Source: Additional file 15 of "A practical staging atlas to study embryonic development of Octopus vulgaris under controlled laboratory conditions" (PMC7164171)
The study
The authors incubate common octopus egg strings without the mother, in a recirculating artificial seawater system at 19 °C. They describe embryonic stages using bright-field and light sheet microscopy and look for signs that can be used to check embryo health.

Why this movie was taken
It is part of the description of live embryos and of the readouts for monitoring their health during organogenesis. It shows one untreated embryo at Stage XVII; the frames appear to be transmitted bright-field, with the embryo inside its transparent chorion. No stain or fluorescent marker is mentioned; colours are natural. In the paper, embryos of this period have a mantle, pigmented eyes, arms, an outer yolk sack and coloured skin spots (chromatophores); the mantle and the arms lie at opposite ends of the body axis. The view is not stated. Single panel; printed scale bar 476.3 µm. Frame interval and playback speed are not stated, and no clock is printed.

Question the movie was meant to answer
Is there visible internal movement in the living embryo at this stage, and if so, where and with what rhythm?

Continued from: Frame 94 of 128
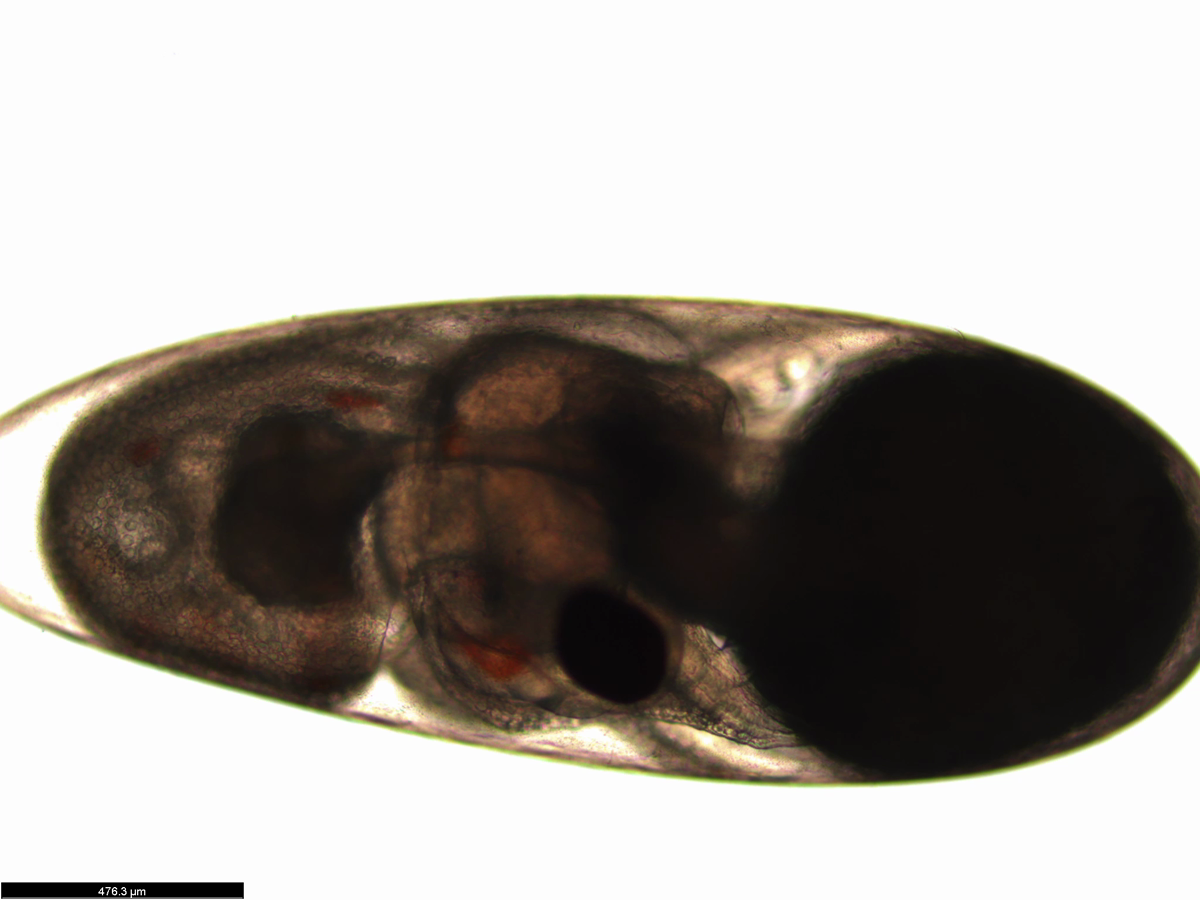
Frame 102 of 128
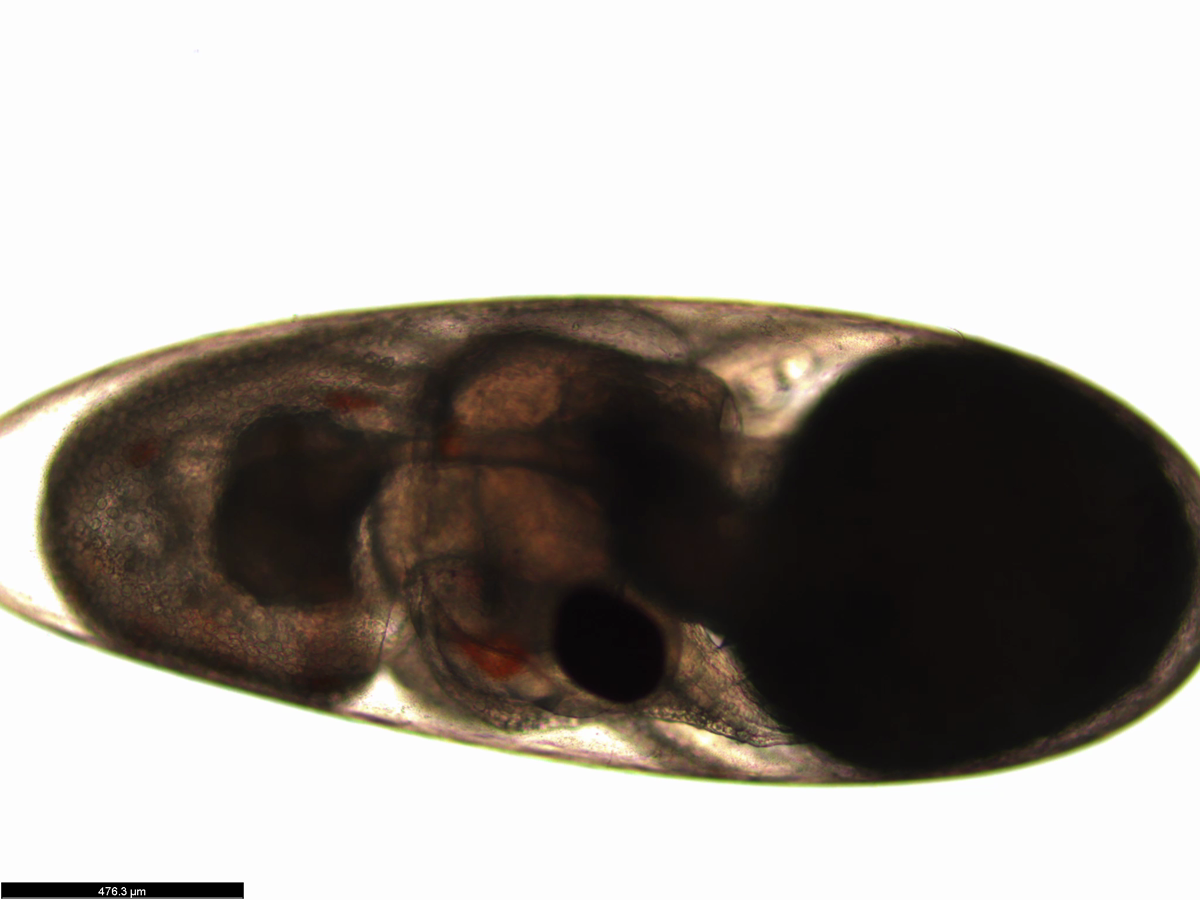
The outer yolk sac leaves its headward pause and begins passing yolk crosswise again, away from the eye-side flank. On the opposite flank, its shoulder beside the arm crown grows rounder and sharper-edged as it fills toward the chorion, while the eye-side margin pulls back and the gap there widens. The change builds gradually, and the eye and arms barely move. The same step followed the same pause around frame 49, so the order of filling, reversal, pause and crosswise return has now largely recurred after about fifty frames. That supports a slow contraction travelling around the envelope in a repeating sequence, probably stirring blood over the yolk, although a sac circling on its neck could still trace this path.

The presumed heart slows again: its pale chamber is faint from 96 to 98, rounded at 99, bright at 100–101 and dim at 102, more than six frames after its frame-94 peak. It slowed by the same amount around frames 42–54, at this same step of the yolk cycle, and beat faster in between. The two motors therefore look linked: yolk pressing on the circulation, or a shared pacing signal, could change the heart's rate. The mantle makes no visible ventilatory stroke.

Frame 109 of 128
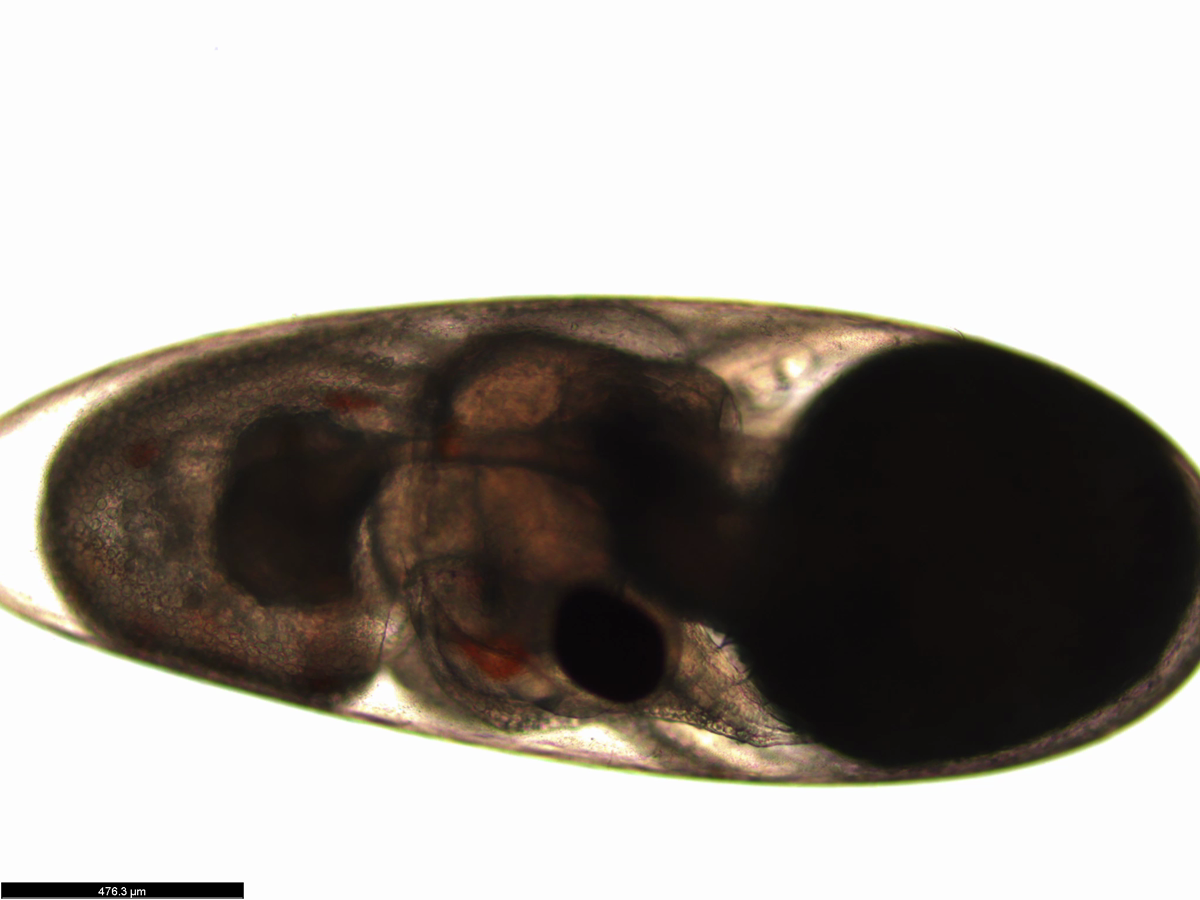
The outer yolk sac carries the crosswise shift on into a push toward its far end, repeating what it did by frame 56, about fifty-three frames ago. The eye-side margin lifts steadily off the chorion and uncovers a little more of the neighbouring arm, while the half of the far end opposite the eye fills the gap left by the headward pause. The head and eye stay still. The envelope is probably tightening along the eye side and squeezing yolk into slack at the far end. A second pass at similar spacing makes the slow cycle more credible, but only about two have been seen, and rocking on the neck is still possible.

The presumed heart beats once within this shift, still slowly: its pale chamber is faint at 103–104, outlined at 105–106, bright and rimmed at 107, and faded by 109, about six frames after its last peak. The small dark spot beside the inner yolk sac is distinct again as the chamber fades, consistent with linked phases. The mantle makes no visible ventilatory stroke.

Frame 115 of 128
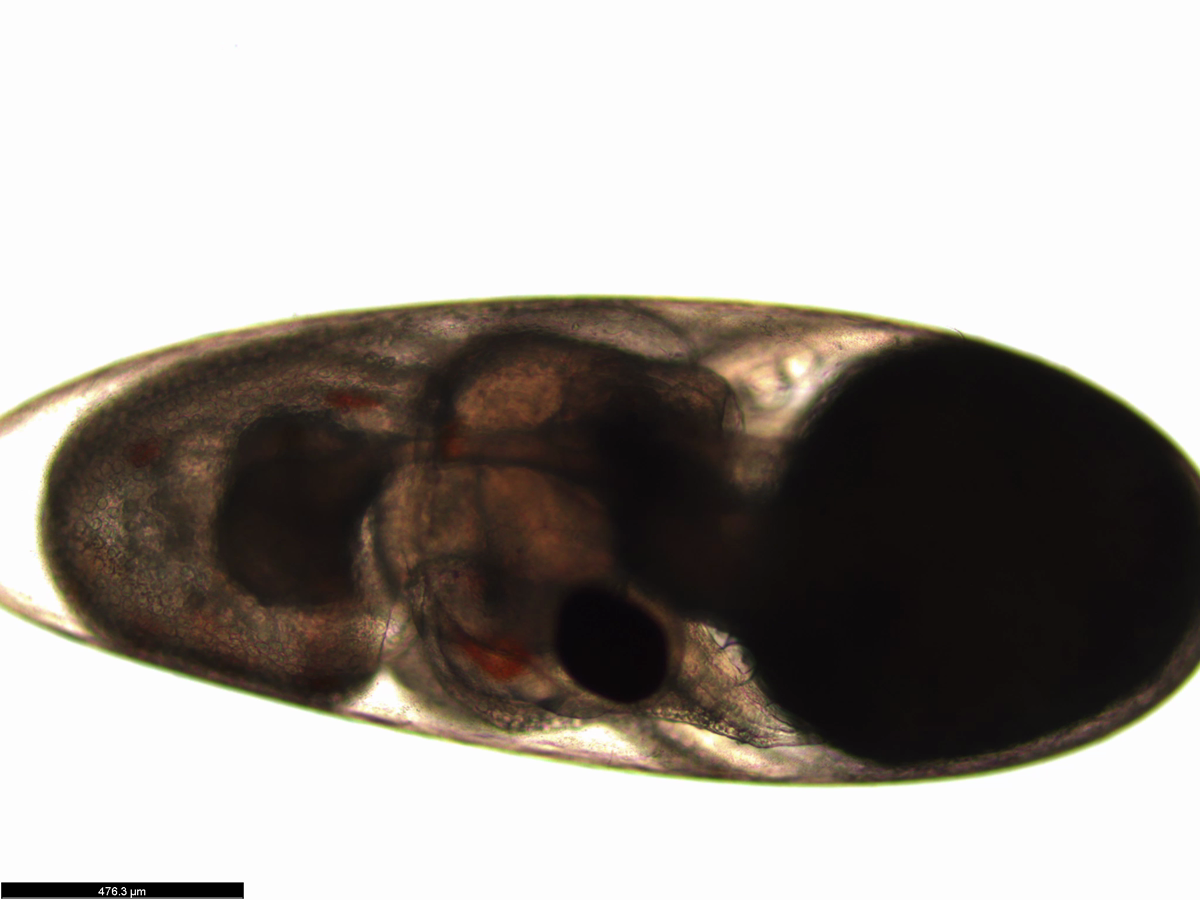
The outer yolk sac is again shifting its yolk away from the arms and into its far end, the phase seen near frames 7 and 62. On the flank away from the eye, the shoulder beside the arm crown loses its sharp edge and draws back slightly, a thin translucent rim, probably envelope, appears over the yolk, and the far end presses up to the chorion. The arm near the eye is slightly more uncovered, while eye and head stay still. This is the third appearance of this phase, at spacings of about fifty-five and fifty-three frames, so the slow cycle now looks periodic. That favours a paced contraction in the envelope, although a regular rocking of the sac on its neck would recur equally well.

The presumed heart completes one more cycle within this shift: its pale chamber is faint at 109–110, bright and rimmed at 111–112, and faded by 114–115, about five frames after the last peak. The mantle makes no visible ventilatory stroke.

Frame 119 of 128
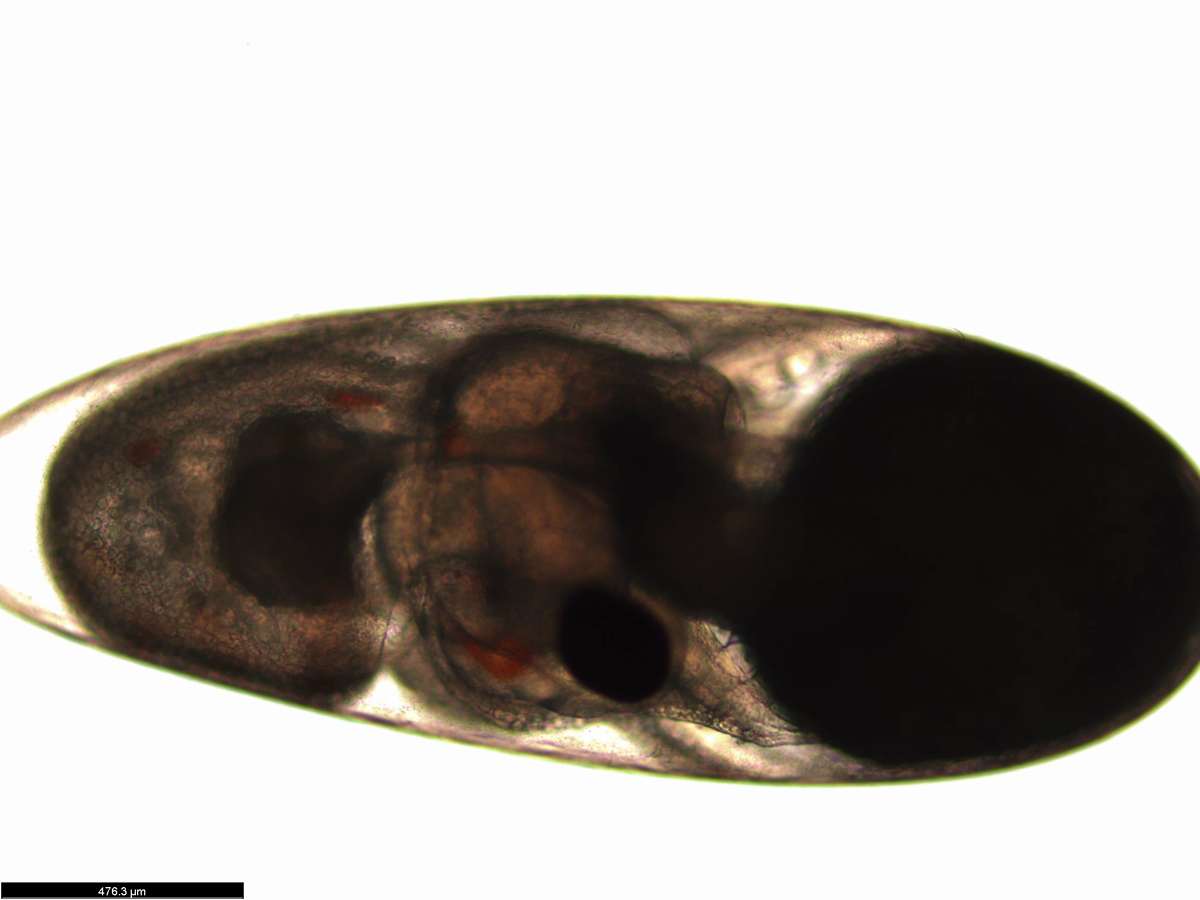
The outer yolk sac moves from filling its far end to passing yolk crosswise toward the eye-side flank, as it did around frames 11–17 and 66–72. On the flank away from the eye, the arm-facing shoulder retreats a little at each step and its translucent rim lengthens, while on the eye side the gap beneath the chorion narrows smoothly. The arms and eye hold still. A third pass through the same order, again about fifty frames after the last, supports a contraction travelling around the envelope, although a sac rocking regularly on its neck could still follow this path.

The presumed heart beats once meanwhile: its pale chamber is faint at 115–116, bright and rounded at 117, rimmed at 118 and patchier by 119, five to six frames after its last peak. The small dark spot beside the inner yolk sac is distinct again at 119 as the chamber fades, consistent with linked phases but not proof of a second pump. The mantle makes no visible ventilatory stroke.

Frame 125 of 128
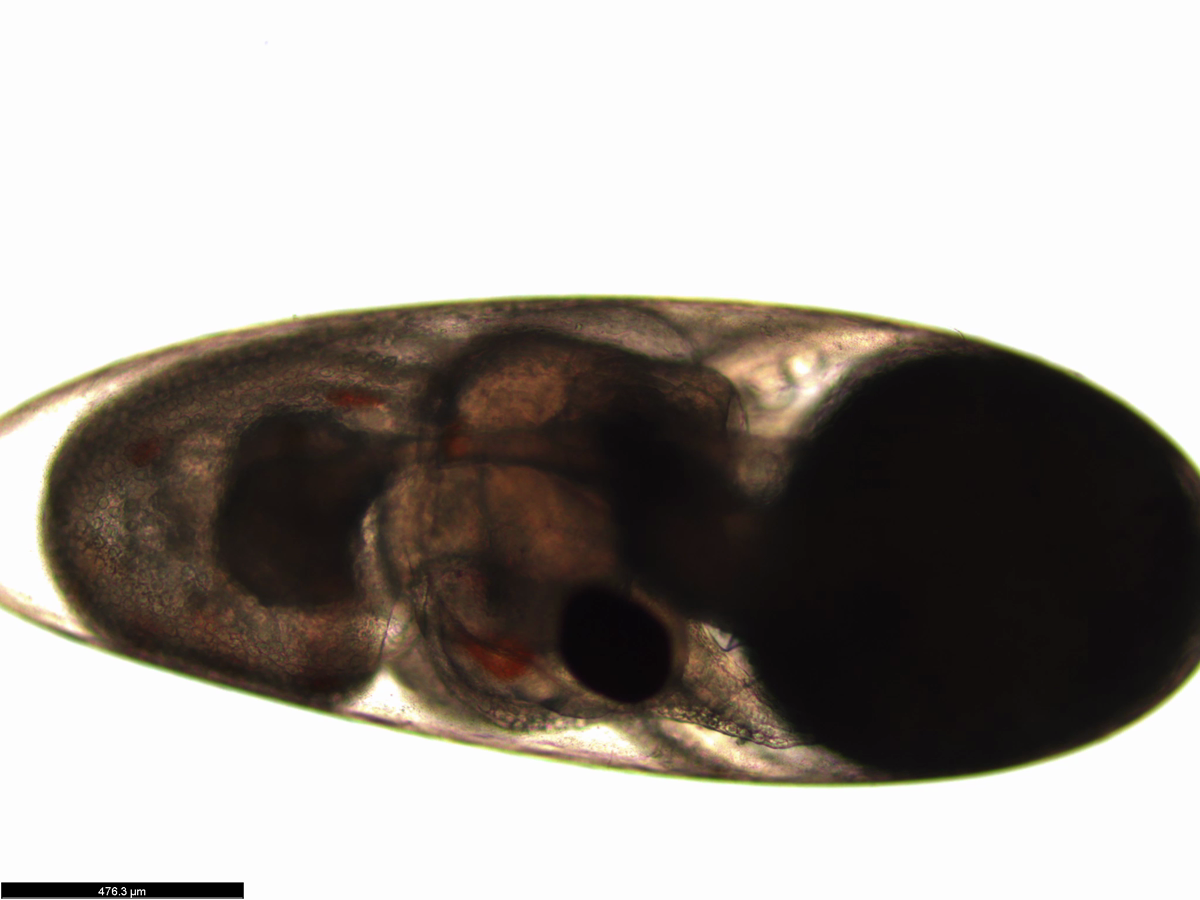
The outer yolk sac completes the crosswise shift begun by frame 119, as yolk slides steadily toward the eye-side flank until the last sliver of space beneath the chorion there closes by 124–125. On the opposite flank, the sac margin draws slightly farther from the chorion, while the arms hold still and the eye is drawn slightly toward the sac, as in the earlier passes. The sac was in a similar state around frames 17 and 72, so this phase has now recurred twice at about fifty-frame spacing. A slow contraction passing around the envelope remains the likeliest cause, though its contracting cells are unseen and regular rocking on the neck is not excluded.

The presumed heart completes one beat during this shift: its pale chamber is weak at 120, bright and rimmed at 122, and faded by 125, just under five frames after its last peak. It has sped up from the six-frame beats around 94–107, as it did in this phase of the previous yolk cycle. It still fills about ten times per slow cycle, so two motors seem to be at work, with their rhythms linked. The mantle makes no visible ventilatory stroke.

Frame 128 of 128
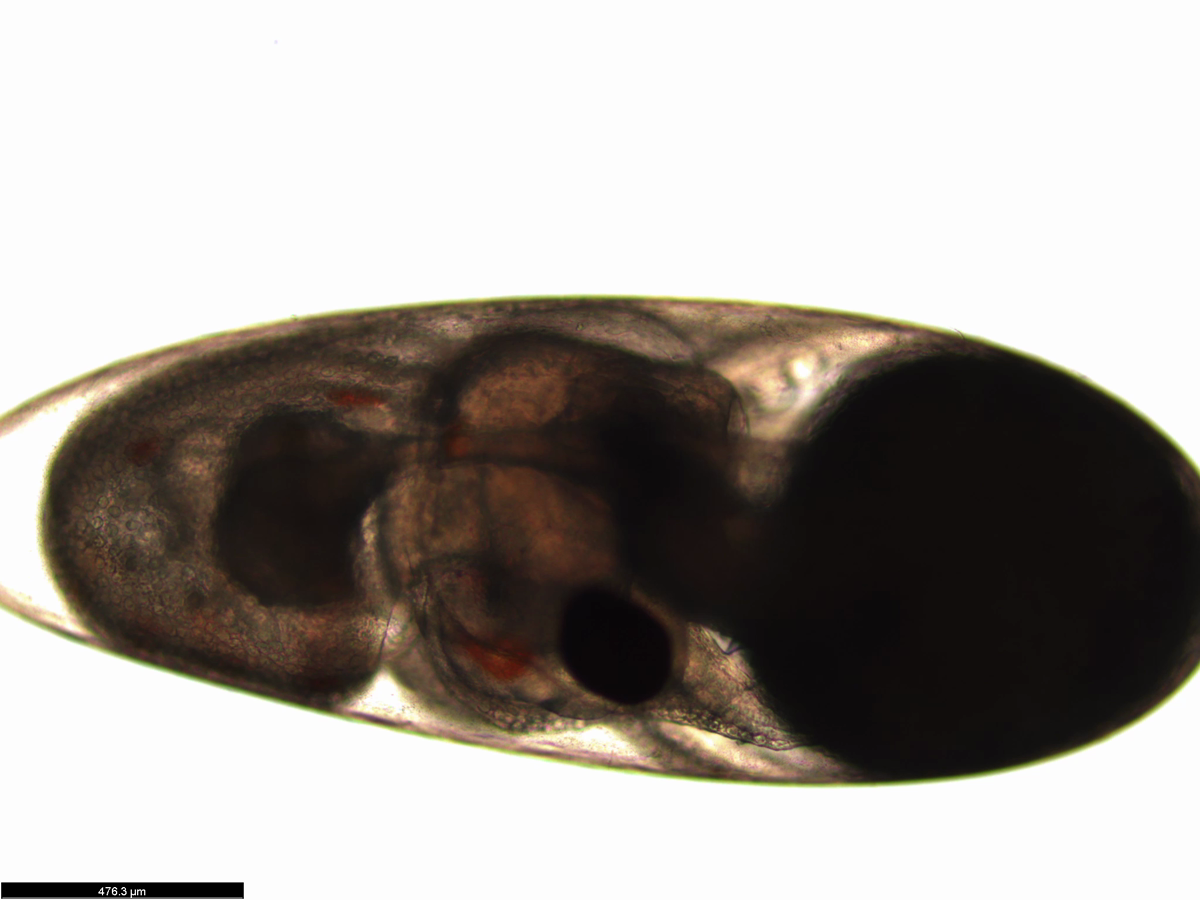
The presumed heart fills one last time on schedule while the outer yolk sac almost stops. The pale chamber in the posterior mantle is faint at frame 125, begins to brighten at 126, is rounded and brightest at 127, and is losing its outline by 128, about five frames after its peak at 122. The sac stays pressed against the chorion on the eye side, with no clear displacement there, so it is probably near the turning point of its slow cycle. The mantle makes no visible ventilatory stroke.

Overall, this embryo shows two internal movements: a fast pulse deep in the mantle, probably a heart or large vessel, and a yolk shift about ten times slower, probably driven by a contraction circling the sac envelope. They are not fully independent, because the beat lengthened from under five frames to more than six and back twice, in step with the yolk cycle. Little more than two slow cycles were recorded, so a circling tilt of the sac remains possible. Without a known frame interval, only the ratio of the rhythms can be given, and which heart is beating stays unresolved.

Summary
The embryo runs on stored yolk, with a large outer sac next to the arms and probably an inner sac in the mantle. Two internal movements went on throughout. Deep in the posterior mantle, a pale chamber about 0.1 mm across, probably a heart or large vessel, filled and faded 25 times, with peaks from frame 2 to frame 127 and a mean spacing of 5.2 frames. Overlying skin cells stayed in focus, which argues against focus drift. The outer sac shifted its yolk about ten times more slowly, its margin moving by up to about 50 µm. Yolk moved toward the far end (near frames 7, 62 and 115), crossed to the eye-side flank (11–17, 66–72, 119–125), returned headward (by 33 and 86), paused (33–41, 86–94), then crossed back (49–56, 102–109). The bulge passed in order around the sac: shoulder opposite the eye, that flank, far end, eye-side flank, eye-side shoulder. A contraction travelling around the envelope probably drives this and may stir blood over the yolk. Simple side-to-side rocking fits poorly, but a circling tilt of the sac would look similar. The mantle made no visible ventilatory stroke.

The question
Mostly answered. Internal movement is clearly visible in two places. The mantle chamber pulses regularly from start to end. The outer sac changes shape with a period of about 53–55 frames, or ten heartbeats. No rate in beats per minute can be given, because the frame interval is unknown, and sampling could hide faster beats. The movie cannot say which heart is beating, or prove envelope contraction. In favour of contraction, the same study's Stage XI movie of yolk contraction also shows one shoulder indenting, then the far end bulging, then the other shoulder indenting. Its caption places such contractions in Stages IX to XVI; if this is the same process, it persists at Stage XVII. In another octopus, contractions cross the yolk membrane from dorsal to ventral (PMC12649247).

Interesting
First, the heart rate follows the yolk cycle. Beat spacing is 4.4–4.8 frames around 12–31, 65–84 and 112–127, but about 6.3 around 42–54 and 94–107. Yolk pressing on the circulation and altering filling, or a shared pacing signal, could link them. Confidence is high that the change is in the movie, low for the cause; uneven frame timing is not excluded. Timed recording while the sac is gently held still would test it.

Second, tissue on both sides of the chamber brightens whenever it fades, and a small dark spot beside the inner yolk sac sharpens then, in nearly every beat though less strongly around 40–55 and 90–108. In *Octopus insularis*, two branchial hearts flank a contracting region that may be the systemic heart (PMC6899024), so this could be alternating hearts, or tissue pushed aside by one; confidence is low. Fast light-sheet imaging with labelled muscle would distinguish these.

Third, the head is drawn to and fro with the yolk cycle. The eye moves about 14 µm along the body axis, nearest the sac near frame 21 and farthest near 105. Mechanical pull through the yolk neck is likely; confidence is moderate. Tracking the neck would test it.

Fourth, the chromatophore beside the eye spreads from about 3,900 to 7,000 µm² in frames 1–7 and then shrinks only slightly. It did not become compact again when the head returned to similar positions, so tilt is an unlikely cause and its muscles probably already work; confidence is moderate, from one event. Nerve block or light stimulation would test this.

